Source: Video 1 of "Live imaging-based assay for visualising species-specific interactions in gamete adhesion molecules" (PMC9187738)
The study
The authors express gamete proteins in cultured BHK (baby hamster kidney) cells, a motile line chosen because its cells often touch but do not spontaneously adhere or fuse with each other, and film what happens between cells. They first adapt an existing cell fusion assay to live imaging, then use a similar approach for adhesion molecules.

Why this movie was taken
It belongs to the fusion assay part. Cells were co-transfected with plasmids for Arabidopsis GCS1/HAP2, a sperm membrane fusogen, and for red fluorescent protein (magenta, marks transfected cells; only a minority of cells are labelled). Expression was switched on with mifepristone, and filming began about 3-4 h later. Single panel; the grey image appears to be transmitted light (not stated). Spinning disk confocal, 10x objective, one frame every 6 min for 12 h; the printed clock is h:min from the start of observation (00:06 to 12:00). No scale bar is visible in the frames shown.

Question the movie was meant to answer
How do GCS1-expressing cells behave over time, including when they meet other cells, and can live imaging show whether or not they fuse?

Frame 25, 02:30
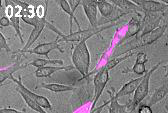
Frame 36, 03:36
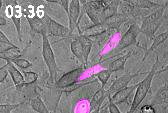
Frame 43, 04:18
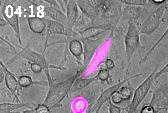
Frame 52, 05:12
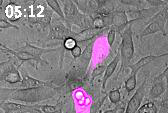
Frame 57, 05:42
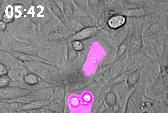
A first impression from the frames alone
Sister cells part by a nucleus-wide RFP-free gap, then re-join end to end and stay one body. The frames show an equal cleavage at about 02:00, an RFP-free gap from 03:06, a thin RFP strand from the upper daughter at 03:42 to 03:48, and one continuous body by 04:06 to 04:18 that never separates again. RFP goes from a thin strand to full width in about 20 min, as an expanding fusion pore would allow. Work on other fusogens in BHK cells suggests sisters are preferred fusion partners, so GCS1 may act on recently divided cells. The strand appears where the daughters faced each other, so a midbody bridge too thin to show RFP could have survived, and regression of that bridge is a serious alternative. Either route would give a binucleate cell, so counting binucleate cells alone would overestimate GCS1 fusion.

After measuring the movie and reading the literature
Divided sister cells join back into one
In one filmed case, a cell given a plant sperm fusion protein divides, its two daughters draw apart until no red label joins them, and about 40 minutes later they look like one cell again; the authors already show this case and mention such events in one sentence.

What could not be tested comes first: there is no membrane or midbody marker and no control movie, so one event (1 of 1 scorable GCS1 sister pair) cannot show that complete membranes fused or that GCS1 was the cause.

The observation itself is real. A red-labelled BHK cell cleaves at 02:00. Its daughters crawl apart on a neck that thins to a strand by 03:00. In 7 of 7 frames from 03:06 to 03:42 there are two red bodies 8-12 pixels apart with almost no red between them. At 03:48 red joins them; one frame later there is a short break elsewhere; then they are one body, in 24 of 24 frames from 04:06 to 06:24. Later frames, where the body touches another labelled cell, were judged by eye only. The first reader's timing needs small corrections, and the break at 03:54 means closure is not a smooth widening, so pore growth cannot be read from it.

Evidence against a clean separation: in transmitted light a dark thread lies across the red-free gap. It is darker than all 300 matched paths at 03:42 and among the darkest tenth from 03:18 on, but unremarkable at 03:06 and 03:12. It could be a midbody bridge, a renewed contact or a neighbour's process. Evidence for a fusogen effect comes from the paper: 2.2% fusion with GCS1, 0.6% with RFP alone; but the loop deletion gives 1.2%, over half the GCS1 rate, so a background of such events is plausible. In the companion study, blocking proliferation did not lower multinucleation by another protein, IZUMO1. I put fusion of sisters in contact at about 50% and bridge regression at about 43% (inference).

The other four videos carry no GCS1. Four of four labelled sister pairs in them did not re-join within two to three hours, which is too short and too different to be a control.

The finding is not new. Figure 1A is this same event, gap included, and the text names 'frequent fusion of daughter cells after cell division'. The nearest other paper, PMC9671554, says sisters are the typical fusion partners in this assay. What is left is a caution about an uncut bridge in the paper's example, resting on one low-resolution pair.

Verdict: observation confirmed, interpretation partly supported, already in the source paper, low interest.

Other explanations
1) Late regression of an uncut bridge, i.e. failed abscission (about 43%). For: a red strand is visible until 03:00; merging occurs where the daughters faced each other; a transmitted-light thread lies across the gap, strongest at 03:42; similar events occur without fusogen (0.6%). Against: no clear thread at 03:06-03:12, so a continuous bridge is not shown; blocking proliferation with FdUrd did not lower IZUMO1 multinucleation in BHK cells, a different protein. 2) Overlap of two still-separate sisters in projection (about 5%). For: low resolution, saturated colour, the break at frame 39. Against: a single outline in 24 of 24 frames, and the authors score it as fused. 3) Display or compression artefact (about 2%). Against: seven consecutive frames, and the same gap in the paper's own 3:18 panel.

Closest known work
Nearest: PMC9187738 (source, opened): same cells, same event, same reading. Next: PMC9671554 (opened; Brukman, Nakajima and others 2022): same BHK live assay with EFF-1 and IZUMO1; fusion typically between sister cells several hours after cytokinesis; separated sisters mix about 6 h after mitosis starts; FdUrd test of failed cytokinesis for IZUMO1. It differs in fusogen and delay. PMC9259645 (opened, keyword search only): no sister-cell fusion passage returned. PMC5350521 (guessed id for Valansi 2017, the original GCS1 BHK assay): not in the open collection, not read. Left as new: only the remark that a thread is visible in transmitted light across part of the red-free interval of the paper's example.

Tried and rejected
A minimum-chroma path trace misrouted through the second labelled cell at frame 30; replaced by a masked nearest-gap corridor. Random point pairs as the thread control were not matched to cell edges; repeated with matched edge paths. Pore-growth rate not claimed: widths are good to 1-2 px, colour is saturated, and frame 39 breaks the trend. Nuclear count not claimed: RFP fills the cell, and the two dark spots near 06:30 could be nuclei or vacuoles. Other movies as controls: no GCS1, short follow-up.

